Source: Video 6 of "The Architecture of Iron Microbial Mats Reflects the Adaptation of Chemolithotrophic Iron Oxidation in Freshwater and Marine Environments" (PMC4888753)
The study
The authors examine the structure of iron microbial mats from a freshwater site and from deep-sea vents, and culture freshwater sheath-forming iron-oxidizing bacteria to learn how the mats develop. Sheaths are tubes mineralized with iron oxyhydroxide; the bacteria can live inside them as short filaments of cells.

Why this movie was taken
It is part of the live observation of Leptothrix-like bacteria (Leptothrix ochracea enrichment, not a pure culture). The inoculum is sheath-rich freshwater mat from Lakeside Drive, Maine, grown in filtered environmental water in a glass microslide chamber, with iron sulfide at one end and the other end open to air, giving opposing Fe(II) and oxygen gradients. Time-lapse light microscopy, single panel; no stain or fluorescent marker is described for these cultures, so the blue colour is not a reporter. Scale bar 20 µm. The frame interval and the direction of the gradients in this view are not stated.

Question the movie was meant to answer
How do the cells and the sheath material change over time, and where are the cells relative to the sheath?

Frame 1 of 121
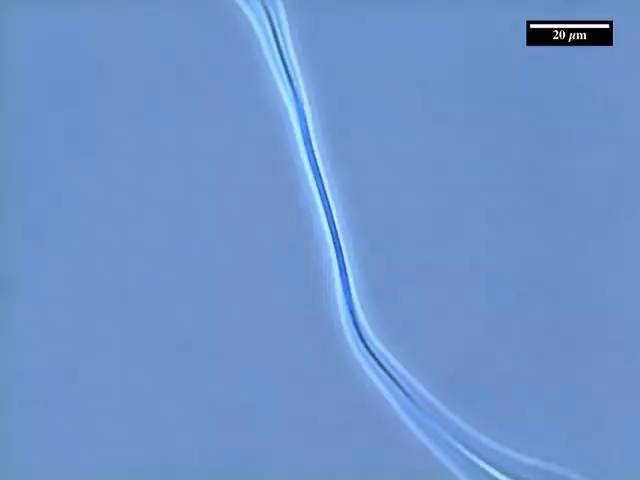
Leptothrix-like bacteria make a living where Fe(II) and oxygen meet: they promote iron oxidation and direct the resulting oxyhydroxide into an organic tube around a chain of cells, instead of letting it encrust the cells themselves. In *L. ochracea* mats, known from other work, most of the sheath is empty and only short filaments occupy it, often near one end; cells keep extending the tube and leave mineralized material behind. The movie asks whether that pattern appears live: do the cells stay put, grow or move along the sheath, and does the sheath change once they have passed?

At the start, the culture shows a long, gently bent filamentous structure crossing the field, with both ends beyond view. Its contrast comes from refraction, so a dense core is not by itself proof of cells. The continuous core, roughly 1–2 µm wide, could be a cell filament inside a sheath or an unoccupied sheath; no septa or individual cells are resolved. Toward both ends the structure opens into several paler strands, which may be separate sheaths bundled along the middle, although defocus of a single tube could also spread its edges this way. The surrounding water contains no obvious free-swimming cells. One frame cannot show growth, movement or mineral deposition.

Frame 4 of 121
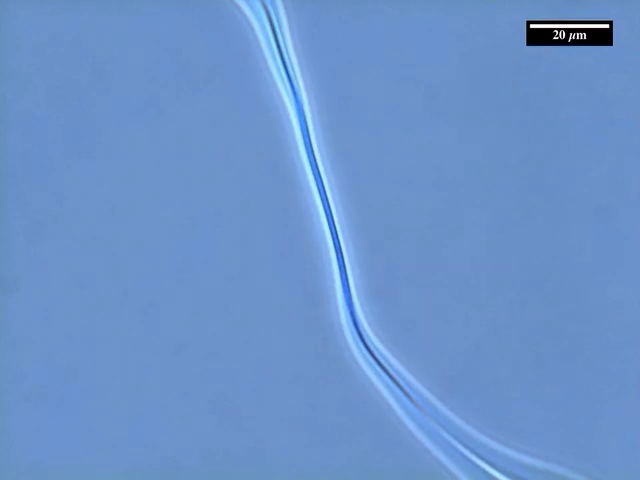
The sheath structure holds its place and form over these first frames: its path, bend, core width and the splayed strands at either end all stay the same. The surrounding water also remains free of obvious swimming cells.

This stillness suits a structure that is anchored or stiff enough not to drift or flex, as a mineralized sheath would be. It says nothing about the bacteria inside. The picture quality in these opening frames is too coarse to keep the fine texture of the core, so septa could neither be seen nor followed even if a chain of cells were moving through the tube. Any growing tip could also lie outside the view. Whether the core contains cells therefore remains open; repeated cross-marks or an end travelling along a fixed tube would settle it.

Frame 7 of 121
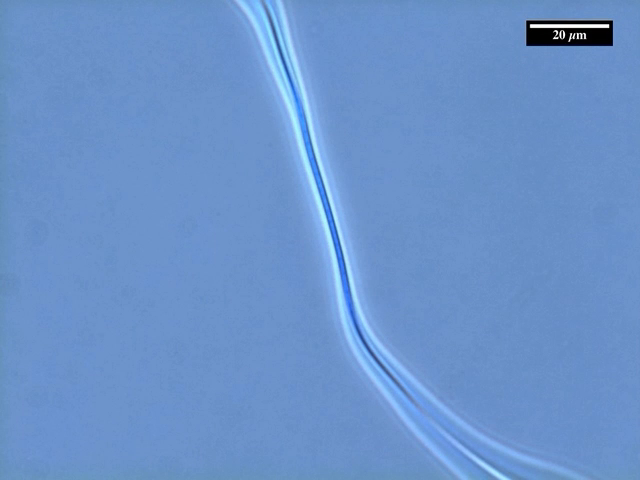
A chain of cells now shows itself inside the sheath, already on the move. Faint cross-marks appear along the paler part of the core and shift together toward the bend, about 0.8 µm per frame from around frame 5, while the tube around them keeps its course and its walls stay put. Marks that travel together inside a fixed tube are most simply septa between cells, so this stretch is occupied and the filament is sliding through it.

The marks are lost near the bend, where the tube seems to leave the focal plane, and no end of the chain is in view. The cells therefore probably continue in both directions. The walls gain no obvious thickness, so any iron oxyhydroxide added here is too little to see over these few frames. That fits the pattern known from *L. ochracea*, in which cells move forward and lay down new sheath at a leading end, though no such end is visible here.

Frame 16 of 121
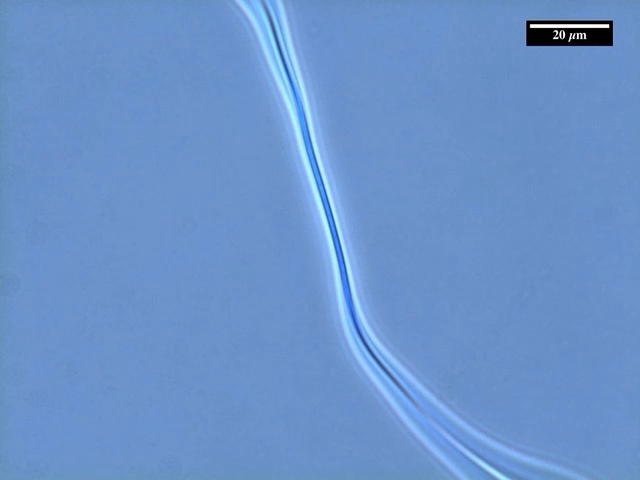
The cell chain keeps sliding through the sheath toward the bend, carrying its septa about 7 µm further in these nine frames at close to 0.8 µm per frame. The septa are mostly about 4 µm apart, close to the length of *L. ochracea* cells from this same site, about 3 µm long and 1 µm wide [PMC3060100], so each interval is probably one cell.

All the septa that can be followed move at the same pace, as they would if the filament travels as a unit through the tube. If elongation of these cells were pushing the chain, septa farther along should move faster than those behind.

The sheath's bend and width do not change as the cells pass. The core in the middle of the stretch grows gradually paler, while septa run through both its darker and paler parts, so this shading does not mark empty tube; cell contents or focus could cause it.

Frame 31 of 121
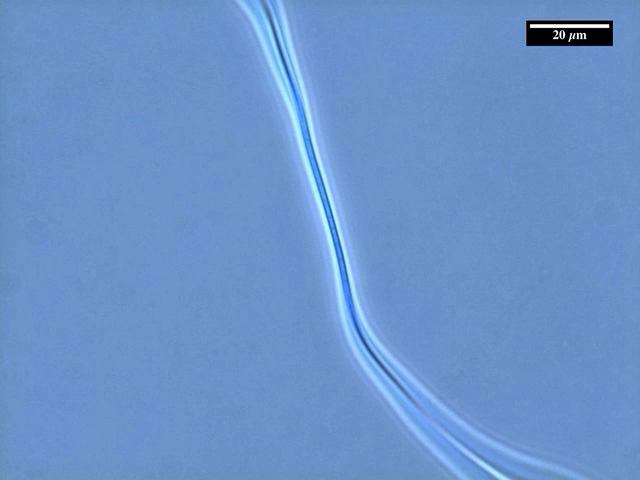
The cells continue their steady slide, carrying the septa about 11-12 µm toward the bend in these 15 frames. Septa spread over some 25 µm of chain share one speed, so the cells between them neither stretch nor crowd. Growth or division within this stretch is too slow to detect and cannot be what moves it: the filament is sliding.

From about frame 26 a faint boundary enters where the strands part, at the edge of the view farthest from the bend, and by frame 31 it has come in about 4 µm at the same pace as the septa. It is blurred there, but it is probably the rear end of the chain. The core behind it is slightly darker, as emptied lumen might be. The cells ahead fill the core from there to the bend, roughly 85 µm or more than 20 cells, and probably continue beyond.

No particles build up in the water, and no new cells or crust appear on the outside of the sheath, so neither free iron oxyhydroxide precipitation nor colonization is detectable here.

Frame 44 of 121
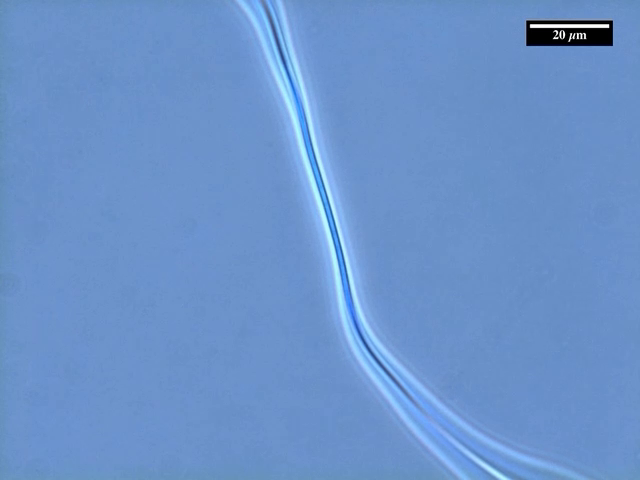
The chain's probable rear end comes further into view, travelling about 12-13 µm toward the bend between frames 31 and 44 with the septa ahead of it keeping pace. The boundary is still faint because the tube is out of focus where the strands part, but the core behind it stays slightly darker and carries no moving marks, so the cells are probably leaving empty sheath behind them.

Most steps are about 0.8 µm per frame. Between frames 42 and 43 the boundary and the septa jump together by about 2.7 µm, then resume the former pace. Either the whole chain slipped briefly or the interval between those two frames was longer.

The sheath's path, bend and splayed strands do not move with the cells, so the bacteria push or pull against a tube that is itself anchored. The wall gains no visible thickness and the surrounding water stays clear; a mineral coating too thin for light microscopy cannot be excluded.

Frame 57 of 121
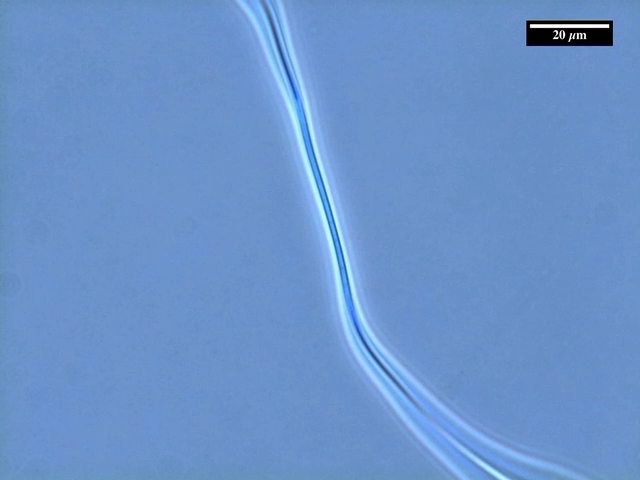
The rear end of the cell chain comes into focus as a sharp boundary where the strands converge, and it advances about 9 µm toward the bend from frame 44 to 57 while the walls stay in place. The septa in the paler core ahead move with it at the same 0.7 µm per frame, and the darker core behind it carries no moving marks. The paler side is therefore the cells, and the darker side the lumen they have just vacated.

A trailing end that follows its septa at equal speed cannot be drawn forward by elongation of the cells in view; the whole visible filament is sliding. The last cells keep regular lengths of about 3.5-4 µm. The tube does not follow the cells or fold behind them, as expected of a sheath that outlasts its occupants.

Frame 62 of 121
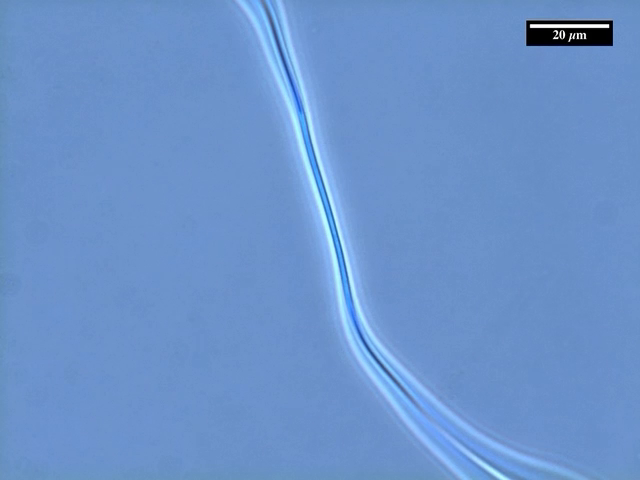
The cell chain keeps sliding toward the bend, its rear end moving another 3.5 µm in five frames, in small steps of one direction and without reversal. The pace, about 0.7 µm per frame, is the same as since frame 44, and the septa ahead keep step with it.

The distances from the end to the septa of the last few cells do not change, so these cells are carried along without lengthening. The walls, bend and splayed strands stay fixed, so the filament moves against a stationary tube and leaves empty lumen behind. The far limit of the paler core near the bend does not shift although septa run up to it, so that limit is probably where the tube goes out of focus; the chain's leading end is hidden there or lies beyond view.

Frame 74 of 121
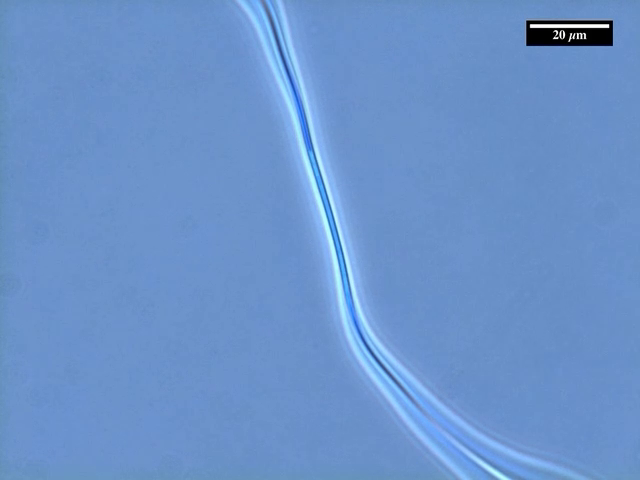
The cell chain slides about another 10 µm toward the bend over these 12 frames, one way and without a pause, inside a stationary tube. Up to frame 73 the pace stays near 0.7 µm per frame; between frames 73 and 74 the rear end and the septa ahead of it jump together by about 2.5 µm. A similar jump came 31 frames earlier, between frames 42 and 43. Two jumps of the whole chain, each worth three or four normal steps, suggest uneven frame timing, though a slip is possible.

The paler stretch between the rear end and the bend is visibly shorter, yet the cells within it keep their lengths and their septa run up to its far limit. The chain is therefore passing on beyond the bend, where tilt or focus hides it, rather than contracting.

The sheath does not collapse behind the cells. Its width changes by no more than about 0.2 µm as they leave, so it does not need cells inside to stay open. New mineral remains undetectable.

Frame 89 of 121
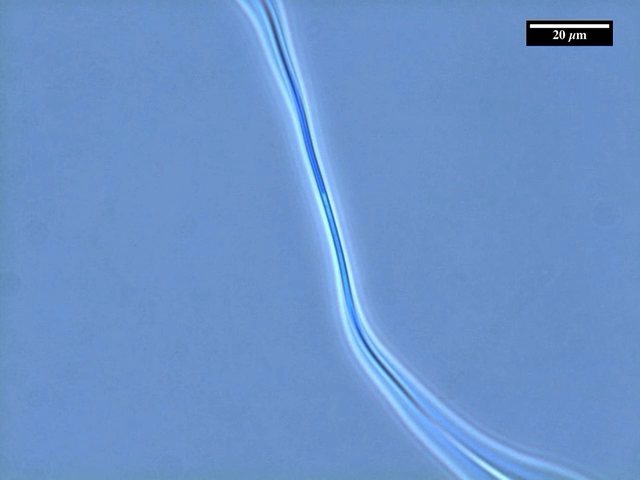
The cell chain slides about another 11 µm toward the bend in these 15 frames, always in the same direction and at about 0.73 µm per frame, inside a sheath that keeps its course and width. The bacteria have now vacated roughly 33 µm of tube since frame 44.

The last four cells still lie about 3.3-4 µm apart from septum to septum, as they did around frame 50. Elongation of these cells contributes nothing measurable to the movement, so a propulsive process must act on the chain. In *L. ochracea*, filaments are thought to move by excreting sheath fibrils that become encrusted with ferric oxyhydroxide as the cells pass [PMC13386937], which would join motility to tube-building. That is a plausible source of the push here, but no secretion is visible.

The septa pass out of sight at the bend without slowing, so the leading end lies farther on. The tube left behind shows no collapse or visible new mineral.

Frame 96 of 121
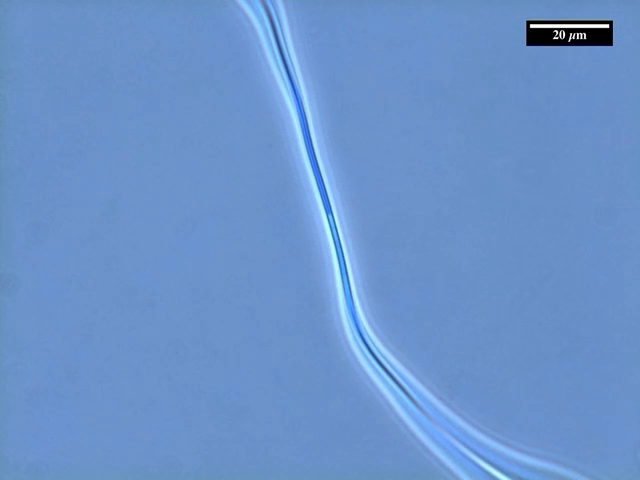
The cell chain keeps sliding toward the bend, its rear end covering about another 5.5 µm in seven frames in nearly equal steps, inside a sheath whose walls and course stay fixed. It has now travelled about 38 µm since frame 44.

The pace is about 0.8 µm per frame, within the 0.7-0.8 µm seen throughout apart from the two jumps. The last few cells follow the end at fixed distances. Constant speed with unchanged cell lengths fits sliding and leaves little room for growth as the driver. Probably a motility or secretion process acts steadily along the chain, but no motor is visible here.

The end passes smoothly through the lumen without snagging, so any mineral does not obstruct it. The paler, occupied stretch ahead shortens again as its front cells pass out of sight at the bend.

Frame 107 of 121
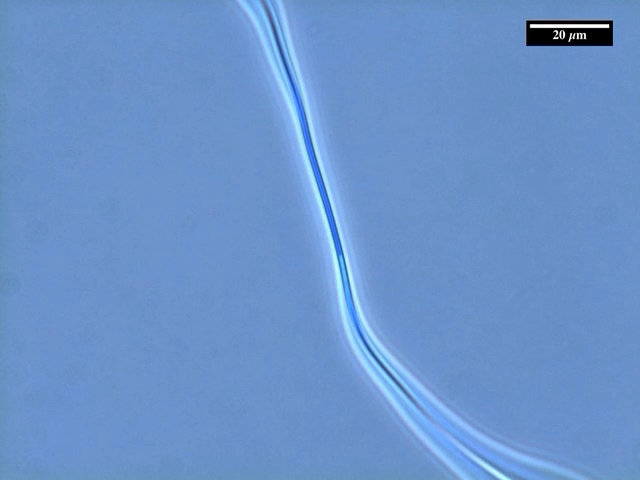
The cell chain slides about another 10-11 µm toward the bend, bringing its travel since frame 44 to roughly 49 µm, while the sheath's walls and course stay fixed. Most steps match the earlier 0.7-0.8 µm per frame, but between frames 104 and 105 the rear end gains about 3 µm, then returns to its former pace. This is the third such jump, after those at frames 42-43 and 73-74, each 31 frames apart. A spacing that regular points to longer gaps in the recording rather than to cells slipping along the wall.

The last cells keep their lengths across the jump, so the chain is carried forward whole. The emptied lumen keeps its width behind the end to within about 0.2 µm, with no visible collapse or added mineral. The occupied stretch has shrunk to roughly 15-18 µm before the bend, and no leading end appears there. If the cells continue past the bend, the core beyond should change once the rear end arrives.

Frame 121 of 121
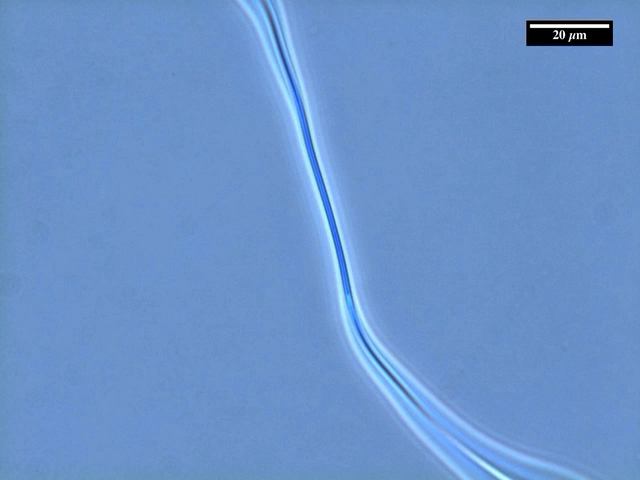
The cell chain keeps sliding toward the bend to the last frame, its rear end moving about another 10 µm for a total of roughly 59 µm since frame 44. The steps are fairly even, close to 0.7-0.8 µm per frame, with no further jump. Only the last few cells remain in view before the bend.

The movie ends just before the rear end enters the bend, so the expected change in the core beyond it goes untested and the leading end is never seen. The cells are nevertheless placed: they are the paler, septate core ahead of the boundary, and the unmarked, darker core behind it is the tube they have left. Their common speed and fixed lengths make this sliding rather than elongation, though the propulsive mechanism is unseen.

The clearest result is that a whole chain of cells can move through a sheath that stays in place. Its course and width hardly change as they pass, consistent with a durable tube that outlasts its occupants, as in *L. ochracea* mats. Neither sheath construction nor clear mineral deposition was seen here.

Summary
Leptothrix-like bacteria live as chains inside tubes that become mineralized with iron oxyhydroxide. In other work on *L. ochracea*, moving chains lay down sheath and leave most of it empty [PMC13386937, PMC3060100]. Here the tube kept its bend, width and splayed ends from frame 1 to 121 while a chain of cells slid through it. Septa, mostly about 4 µm apart, were already moving toward the bend by about frame 5, at 0.7-0.8 µm per frame; the first four frames are too coarse to tell. The chain's rear end came into view around frame 26, sharpened by frame 57, and travelled about 25 µm between frames 57 and 89 and 26 µm more by frame 121, without reversing. Jumps of about 2.5-3 µm at frames 42-43, 73-74 and 104-105 come 31 frames apart, so they are probably recording gaps. Behind the end the core is darker and unmarked: vacated lumen. The movie stops just before the end reaches the bend. Sheath building, division and clear new mineral were not seen. Because the frame interval is unknown, the true speed cannot be given; *L. ochracea* chains leaving their sheaths were reported at 1-2 µm per minute [PMC5037351].

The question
The movie answers much of this. The cells are inside the core, ahead of the moving boundary, and change position as one chain while their tube stays put. At first they fill the core from the far edge of the view to the bend, more than 20 cells; by frame 121 only the last few remain before the bend. The sheath shows no visible change in course and at most about 0.2 µm in width, though fine coating could escape light microscopy. Where the cells sit relative to the growing tip is not shown here, because the leading end stays out of view. The companion movie captioned with this one does show a free tip: it advances about 0.8 µm per frame with septa following at the same pace, and a similar rear end enters later. That suggests the chain and the building of new tube move on together.

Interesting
First, the chain moves as a rigid unit. The last four cells keep the same lengths from about frame 50 to 113, so sliding, not elongation, carries them; quite sure. What propels it is a guess, perhaps fibril secretion against the sheath. Timed imaging with a label on newly secreted sheath would test this, and reversing the Fe(II) and oxygen gradients would test whether they set the direction.

Second, the core and the walls around the cells grow slightly brighter before the rear end passes, and the wall halo beyond the bend also brightens slowly, by about 5%. This could be slight mineral build-up around occupied tube, different cell contents, or focus drift. I am unsure; repeated focus stacks or iron mapping of the same tube would tell.

Third, the lumen stays open behind the end. The inner face may resist mineral build-up, or the wall may be stiff enough without cells; fairly sure of the stable width, unsure of the cause. Electron microscopy of sections through occupied and vacated stretches would test this.

